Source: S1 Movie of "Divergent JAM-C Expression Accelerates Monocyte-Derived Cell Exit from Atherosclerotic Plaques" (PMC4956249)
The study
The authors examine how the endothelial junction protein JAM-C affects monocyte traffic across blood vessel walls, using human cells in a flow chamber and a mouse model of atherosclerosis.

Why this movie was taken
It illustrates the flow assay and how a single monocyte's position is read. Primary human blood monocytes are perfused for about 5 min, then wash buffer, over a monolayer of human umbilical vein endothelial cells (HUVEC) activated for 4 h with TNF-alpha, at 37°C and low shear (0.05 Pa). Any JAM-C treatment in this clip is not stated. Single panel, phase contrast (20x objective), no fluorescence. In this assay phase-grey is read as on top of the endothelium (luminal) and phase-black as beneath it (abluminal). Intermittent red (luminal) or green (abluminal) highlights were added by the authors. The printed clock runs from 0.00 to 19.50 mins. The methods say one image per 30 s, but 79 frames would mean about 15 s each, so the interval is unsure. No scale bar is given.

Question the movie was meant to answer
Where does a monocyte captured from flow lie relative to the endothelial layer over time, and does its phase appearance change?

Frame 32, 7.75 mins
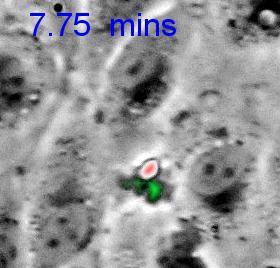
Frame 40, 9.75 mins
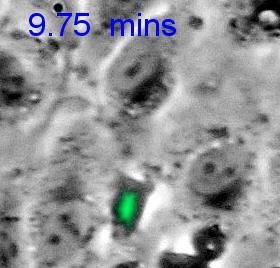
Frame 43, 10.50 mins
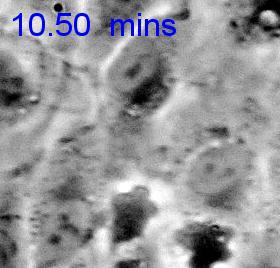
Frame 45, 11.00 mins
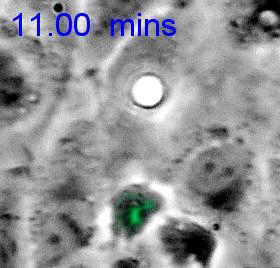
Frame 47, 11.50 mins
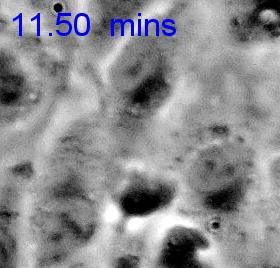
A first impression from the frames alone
One monocyte crosses both ways, and the return site is well away from the entry site. Seen: a dark process appears beneath the bright cell at 7.50 min, the last luminal remnant goes by about 9.50 min, the cell stays mainly phase-dark, and it becomes bright again between 18.25 and 19.25 min. The two sites are nearly two endothelial nuclear widths apart. Known: leukocytes, including monocytes, can reverse transmigrate, and JAM-C is implicated. Inference: the return is not a slide back through the same pore; the cell migrates and then uses a second permissive site. Phase is an indirect depth cue, treatment is unstated and this is one cell.

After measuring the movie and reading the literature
Monocyte returns through a different spot than it entered
One white blood cell slips under a cultured vessel lining, crawls for about nine minutes and comes back up roughly four rounded-cell widths from where it went in; in the authors' second movie 10 of 11 such round trips also used separate spots, but one came back at the same place.

What cannot be tested comes first: there is no z-stack, no junction label and no stated treatment, so depth rests on phase tone and mechanism is open.

A monocyte caught from flow crawls on the endothelium and then passes beneath it. The crossing is gradual: a dark process appears below a bright body at 7.50 min and the last bright knob is seen at 9.00 min. The cell core then sits at 16-39 grey levels in the frames measured, against a background near 150, and is at 250 by 19.25 min. The return is gradual too, a bright speck growing on a dark cell from 18.25 to 19.00 min. The first reader's observation is correct.

The two sites lie 104 px apart, 96-103 px after drift correction: about four bright-core monocyte diameters. The dark cell is followed in steps below a cell length, and a neighbour that came near stays separate. Focus was reset at 17.00 min and the cell stayed dark, so refocusing did not produce the reversal. At 13.5-14 min its edge came within a few pixels of its entry point and it did not surface. That this cell did not slide back through the same opening is therefore well supported. A bright ring at 16.00 min, in one frame, may be a partial emergence and counts somewhat against an unbroken stay below.

The second movie both supports and limits the idea. Of 11 round trips read by eye, 10 had separate entry and exit, 11-37 um apart, but one, track 13, went under, crawled and came back within about 2 um of its entry. One of the ten rests on the final frame. So separate return is common in this one field, not a rule. That the second site is a special 'permissive' one is not shown; chance meeting of a border fits as well.

The behaviour is already in the source paper. Its legend calls this clip transmigration followed by reverse transmigration, Fig 4A draws entry and exit at different borders, and S3 Fig lists coordinates from which I calculate separations of 17.9 and 25.8 um. Figs 5 and 8 and S1 Fig add nothing on sites. The authors did not, in passages I read, compute the distance. Later work scores monocyte return by the same criterion; neutrophil reverse migration can be retraction within a junction. What is left is a small measurement, not a finding.

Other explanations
1. A different monocyte emerged at 18.25 min (about 3%): for, frame gaps and a second dark cell near at 10.5-12 min; against, small steps and separate objects.
2. The cell was never fully below, or dark is flattening or focus (about 6%): for, indirect cue at NA 0.3, soft focus, ring at frame 65; against, two-tone stages at both crossings and dark after refocus.
3. Same pore carried along by the monolayer (under 2%): against, shift about 5-7 px versus about 100 px.
4. Same-place return is the normal route and this cell is an exception (about 3% for this assay): against, 10 of 11 S2 trips were separate; for, track 13.
5. Exit sites are selected rather than met by chance (about 10%, undecided): for, the unused revisit in one cell; against, track 13 did reuse its entry area.
6. Brief partial emergence at 16.00 min (about 25%): one frame only; could be a vacuole, bleb or debris.

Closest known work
NEAREST: PMC4956249 (source, opened): same cell, same event, scheme and coordinates. Left over: only the computed entry-exit distance, the 10 of 11 count with one same-place return, and the unused revisit.
PMC13403075 (opened, passages): monocytes on activated HUVEC under flow, dark-to-bright return scored as rTEM; entry versus exit site not found.
PMC12091226 (opened, passages): primary monocytes on HUVEC enriched at cell borders before, during and after TEM; static, and no reverse transition of nuclear stain was seen, which differs.
PMC4504024 (opened, passages): in vivo neutrophil rTEM with JAM-C loss; other cell, no entry-exit distance found.
PMC8284598 (opened, passages): neutrophil rTEM defined to include retraction after partial or full TEM; contrasts with a long crawl.
PMC12523990 (word search gave no match; abstract seen): monocyte rTEM in diabetes.
Abstracts only: PMC8167051, PMC5810271 (subendothelial crawling), PMC8437435 (transmigration hotspots). The earlier JAM-C/monocyte paper (source ref 4) was not found by search.

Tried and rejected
My first claim that all S2 round trips had separate sites was wrong: it came from 8 tracks picked by eye, and a wider look found the same-place return of track 13. Track 7 as a second same-place case: rejected after frame-by-frame view, though a check's printed list and its median of 16.5 still include it. Track 18's entry point was corrected, 17.2 to 15.3 um. Focus change, monolayer drift and identity swap as causes in S1. Automatic tracking after frame 76 (jumped to an endothelial nucleus). Early distances to the exit point in a check (contaminated by a static dark patch). A micron scale for S1: no calibration exists.

